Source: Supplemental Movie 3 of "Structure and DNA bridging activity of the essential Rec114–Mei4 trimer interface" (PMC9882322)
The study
The authors examine the structure and DNA-binding behaviour of the minimal domain where two copies of the Rec114 C-terminus meet the Mei4 N-terminus (RM-TDB), using purified Saccharomyces cerevisiae proteins. There are no cells in the movie.

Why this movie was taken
In an optical-trap and scanning confocal instrument, two 4.89 µm streptavidin-coated beads (large bright discs) are held with biotinylated lambda DNA stretched between them. DNA that had already been incubated with RM-TDB (20 nM in the loading channel) is moved into a channel without free protein. RM-TDB carries the dye LD650 on Mei4; DNA is stained with SYTOX Orange. The paper text does not say which displayed colour is which dye in this movie. Single panel; printed clock 00:00 to 01:21, apparently min:s; scale bar 2 µm.

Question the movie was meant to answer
Once no free protein is available, what happens over time to the protein signal and to the arrangement of the DNA between the beads?

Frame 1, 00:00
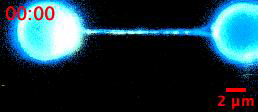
The system is a reconstituted piece of yeast meiotic machinery. Rec114 and Mei4 are needed for Spo11 to make the DNA double-strand breaks that start recombination, and in other work Rec114–Mei4 and Mer2 form dynamic, reversible assemblies in the presence of DNA (PMC12265730). RM-TDB is the minimal domain where two Rec114 C-termini embrace one Mei4 N-terminus. A domain that contacts more than one duplex could hold DNA molecules side by side. Moving the loaded DNA into protein-free buffer removes the supply for rebinding, so the experiment tests how long the protein stays bound and whether the DNA arrangement depends on it.

At the start, the DNA spans the beads as one narrow, nearly straight line, held extended across roughly 13–15 µm allowing for bead glare, somewhat short of lambda's 16.5 µm contour length. RM-TDB coats much of it as bright patches from the left-hand bead to about 2.5 µm short of the right-hand bead. Companion movies, one showing only the protein dye, make this assignment likely: an even signal from the DNA dye, with patches added by labelled Mei4. The dark buffer shows no haze of free protein. A single line does not prove a single molecule, and here the last 2 µm before the right-hand bead already widens into a fan that carries little protein. That is what duplexes with separate anchors, bridged farther along, would look like, although the strands are not yet clearly resolved.

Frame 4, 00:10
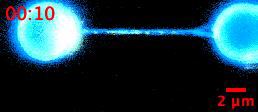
RM-TDB is already leaving the DNA: ten seconds without free protein removes roughly 40% of the protein signal along the line. The loss is uneven. In the 1–2 µm nearest the left-hand bead about two-thirds of the signal goes, while the patches farther along, mainly on the half nearer that bead, lose about a third and persist. Clusters with many DNA contacts would probably last longer in this way, because one subunit letting go is still held by its neighbours. Bleaching may add to the dimming, but evenly scanned light should not empty one end of the DNA so much faster than the rest. The DNA-dye signal does not fall with it.

The more informative place for DNA arrangement is the attachment to the right-hand bead. There the line widens into a fan, with a stronger lower strand and a fainter upper one and, in several scans from 00:03, a dimmer gap between them close to the bead. Two or more duplexes anchored at different points and held together farther along would give this shape. The fan does not lengthen over these ten seconds, so protein loss has begun before any visible unzipping.

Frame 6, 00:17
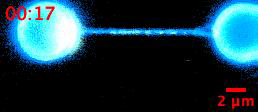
RM-TDB keeps leaving while the DNA holds its arrangement: after 17 seconds about half of the starting protein signal remains, yet one taut line still joins the beads with no resolved gap along it. The left part of the DNA is losing protein fastest, and the patches on the half nearer the right-hand bead have barely dimmed since 00:10, so the protein now looks more evenly shared between the halves. That is unequal loss rather than new binding, which is unlikely without free protein. Individual patches still flicker between scans.

The fan at the right-hand bead persists at the same length. If it is a fork between duplexes, the bridges just inside it are holding against the tension that pulls the strands toward separate anchor points, and enough bridges remain even with half the protein gone.

Beneath that bead, a faint haze hugs the surface at 00:10 and is spread outward at 00:13 and 00:17, as it was in the first scans. It may be loosely tethered DNA, possibly with protein, moving in the buffer; it does not show release from the stretched DNA.

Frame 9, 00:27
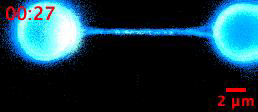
RM-TDB has fallen to roughly 30% of its starting signal by 00:27, and the protein is retreating from both ends toward the middle. The patches span about 8 µm at 00:17 and 00:20 but about 6 µm at 00:27, mostly because the left limit moves inward. The DNA left bare on both sides of this stretch nevertheless stays merged into one line.

The DNA arrangement changes much less than the protein. The fan at the right-hand bead reaches only about 0.2 µm farther in, near the scatter between scans, and a slight flare appears at the left-hand bead. The duplexes may be starting to come apart from both ends. Pulled toward separate anchor points, they would load the outermost bridges most; once those let go without free protein to replace them, the next bridges would take the strain. Bleaching could add to the dimming but would not widen the DNA. No gap has opened along the middle, so full separation is not shown.

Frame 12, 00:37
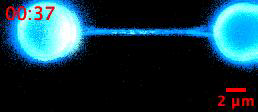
RM-TDB now holds on over a shrinking stretch of DNA, with the loss in these ten seconds coming mainly from the right-hand side. At 00:27 the protein-bearing stretch covers roughly 6 µm; by 00:30 its right limit has jumped inward by nearly 2 µm, and at 00:34 and 00:37 it covers about 3–4 µm. About 20% of the starting protein signal remains. A cluster just left of midspan shifts roughly 0.4 µm toward the middle while its neighbour near the midpoint stays put, so it may be sliding or being pushed, although fading of unresolved neighbours could mimic this.

The DNA at both ends widens a little: the fan at the right-hand bead and the flare at the left each reach about 0.2 µm farther in, with no clear difference in speed. This fits duplexes peeling slowly from both anchors. Between each fork and the protein core lie microns of DNA that carry little visible protein yet remain one line, either held by sparse bridges or released but too close to resolve.

Uniform bleaching would not readily explain the one-sided retreat, and the DNA-dye signal does not fade with it. The middle has not visibly split.

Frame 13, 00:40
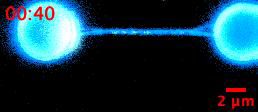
The remaining RM-TDB bridges seem to hold over these three seconds. The protein core still covers about 4 µm with its left limit unchanged, so any retreat from the right is slow or paused. Within it, the protein now looks like several short patches with dimmer DNA between them. Bridging may be thinning into separate clusters, but patches have flickered this much between scans throughout, so one scan cannot show it.

At the right-hand bead, the upper side of the fan rises more steeply toward the surface while the stronger lower strand stays in place. One duplex may be pulling more directly toward its own anchor, but bead glare and compression blur this edge, and the point where the fan begins has not clearly moved inward. The DNA therefore still looks joined through its middle, with no resolved gap. This fits bridges that fail in steps rather than steadily, though that is a guess.

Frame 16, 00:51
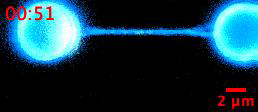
RM-TDB is down to about 8% of its starting signal, and what remains is confined near the middle of the span. The protein stretch shortens from about 4 µm at 00:40 to about 3 µm at 00:44 and 00:47, then to under 2 µm at 00:51, when its left limit steps inward; that last step rests on one scan. The cluster just left of midspan keeps shifting toward the middle, roughly 1 µm in all since 00:20, while a second cluster near the midpoint hardly moves. The beads do not move, so this is not drift. The first cluster may be sliding inward or being driven ahead of the separating strands, but that is a guess.

The DNA changes little in these eleven seconds. The flare at the left-hand bead is about as long as at 00:40, though longer than at 00:20, and the fan at the right-hand bead persists, reaching perhaps 0.1–0.2 µm farther in. Both ends therefore flare toward a narrow middle, as expected if duplexes with separate anchors are peeling inward from both beads. Each lost bridge would pass its load to the next one in, and with no free protein it cannot be replaced. No gap is resolved in the middle, so some bridges probably remain.

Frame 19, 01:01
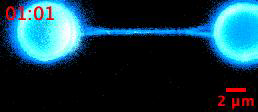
The duplexes continue to separate from both ends, while a few RM-TDB bridges probably still hold them together between. At the right-hand bead, the fan at 01:01 shows two diverging strands with a dimmer wedge that now reaches more than 1 µm from the bead; similar gaps came and went in earlier scans, but closer to the bead. Near the left-hand bead the flare reaches about 0.4 µm farther in than at 00:51, the DNA tapering to a narrow line about 2–2.5 µm from the bead. This widening comes after most of the protein has gone, as expected if lost bridges allow it.

The little protein left stays around midspan, with no clear further loss over these ten seconds. An isolated patch appears near the left-hand junction at 01:01, with only a faint speck there at 00:57. It could be a remnant cluster close to the fork or flicker; one scan cannot decide. Between fork and midspan the line carries almost no protein signal but is still unsplit, so bridging there may be sparse, and complete separation has not occurred.

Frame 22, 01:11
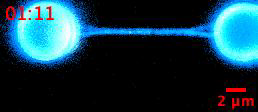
The last RM-TDB bridges appear to hold over these ten seconds, so the forks have slowed or paused. The two strands at the right-hand bead diverge around a dark wedge in every scan from 01:01 to 01:11. The wedge grows darker near the bead, which suggests the strands are moving a little farther apart there, but their junction has not clearly moved inward. The left-hand flare is no longer than before, and the middle remains one narrow line of unchanged width.

The shape itself argues for a remaining link: freed duplexes under tension would run straight between their anchors, whereas these strands bend inward near both beads and stay merged for several microns. A few bridges could do this, and so could duplexes wound around each other.

RM-TDB itself is nearly gone, at about 5% of its starting signal, and the isolated patch by the left-hand junction is absent from 01:04 onward. Faint patches recur only around midspan, changing place between scans. They may be the last protein clusters, losing members without replacement, though bleaching or noise could look similar at this level.

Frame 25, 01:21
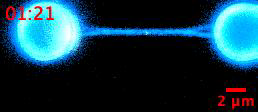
The duplexes are still peeling from both ends when the movie stops, 81 seconds after the start, with almost no RM-TDB signal left on the DNA. The left-hand flare now reaches about 0.5 µm farther in than at 01:11, in three scans in a row. At the right-hand bead the wedge between the two strands deepens and extends slightly inward. The pause at 01:11 was therefore not a final stall.

Between the forks, about 8 µm of DNA remains one narrow line of nearly unchanged width. Only a few percent of the starting protein signal remains, mostly as single spots around midspan. The one at 01:21 lies near the midpoint, where a patch recurred up to about 00:51, so it may be a remnant of that cluster or flicker. Protein too sparse to display may still bridge the duplexes, or strands wound around each other may stay merged without protein. Complete separation is not seen.

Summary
RM-TDB, the minimal Rec114–Mei4 DNA-binding domain, probably bridges several DNA duplexes held between the beads, which would explain why separately anchored strands merge into one narrow line. At 00:00 protein patches cover most of this line, and a short fan already marks its right-hand end. Protein loss starts at once: about 60% of its signal remains at 00:10, 30% at 00:27, 8% at 00:51 and a few percent at 01:21. It empties first next to the left-hand bead, then from the right, leaving a core that shrinks from about 6 µm at 00:27 to under 2 µm at 00:51. The DNA responds later and less. Both ends begin to widen slightly between about 00:20 and 00:40 and widen faster after that; each fork advances by roughly 1 µm in all, and a dark wedge between two strands persists at the right-hand bead from 01:01. Peeling pauses around 01:01–01:11 but resumes by 01:21. The likely mechanism is that bridges nearest the anchors carry most load, release, and cannot be replaced, so the duplexes peel apart from both ends inward. About 8 µm in the middle is still merged at the end. In a companion movie from the same study the reverse happens: as free protein arrives, two diverging strands join over about 3 µm, which supports bridging.

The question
Largely answered. Without free protein, RM-TDB signal on the DNA falls with a time constant of about 23 s (half gone in about 16 s), while the DNA-dye signal does not fall. Companion movies make the dye assignment likely. Bleaching may contribute, but the signal vanishes about three times faster beside the left-hand bead (about 11 s) than in the middle (about 31 s), which uniform bleaching would not give. The DNA goes from one line with a short fan at one bead to a line flared at both beads, with two strands visible at the right-hand bead. Protein loss comes before most of this separation, as expected if bridging held the strands together, but complete separation is not seen and the causal link is not proven.

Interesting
1. The middle stays merged after almost all visible protein has gone (01:21). A few undetected RM-TDB bridges may suffice, or the duplexes may be wound around each other. I am confident of the shape, not the cause. High salt or protease should separate bridged duplexes but not wound ones; rotating one bead could test winding.

2. Protein lifetime depends on position, shortest beside the left-hand bead and longest in the middle. Load on the outer bridges, or more neighbours in the central clusters, could explain this. Confidence is high for the pattern and low for the reason. Four-bead traps with controlled geometry and force could separate the two.

3. One protein cluster left of midspan shifts about 1 µm toward the middle between 00:20 and 00:51, while its neighbour and the beads stay put. It may slide or be pushed by the separating strands; fading of unresolved neighbours could mimic it. Confidence is low to moderate. Faster line scans would show whether single clusters move.

4. The very bright face of the left-hand bead shrinks from 00:00 to 01:21, alongside the patches, while the protein-dye signal of the right-hand bead is nearly level after 00:40. Protein–DNA assemblies on the left-hand bead may also dissociate. Confidence is low because the signal saturates. Unsaturated separate channels, with the laser shuttered for varying times, would test this.

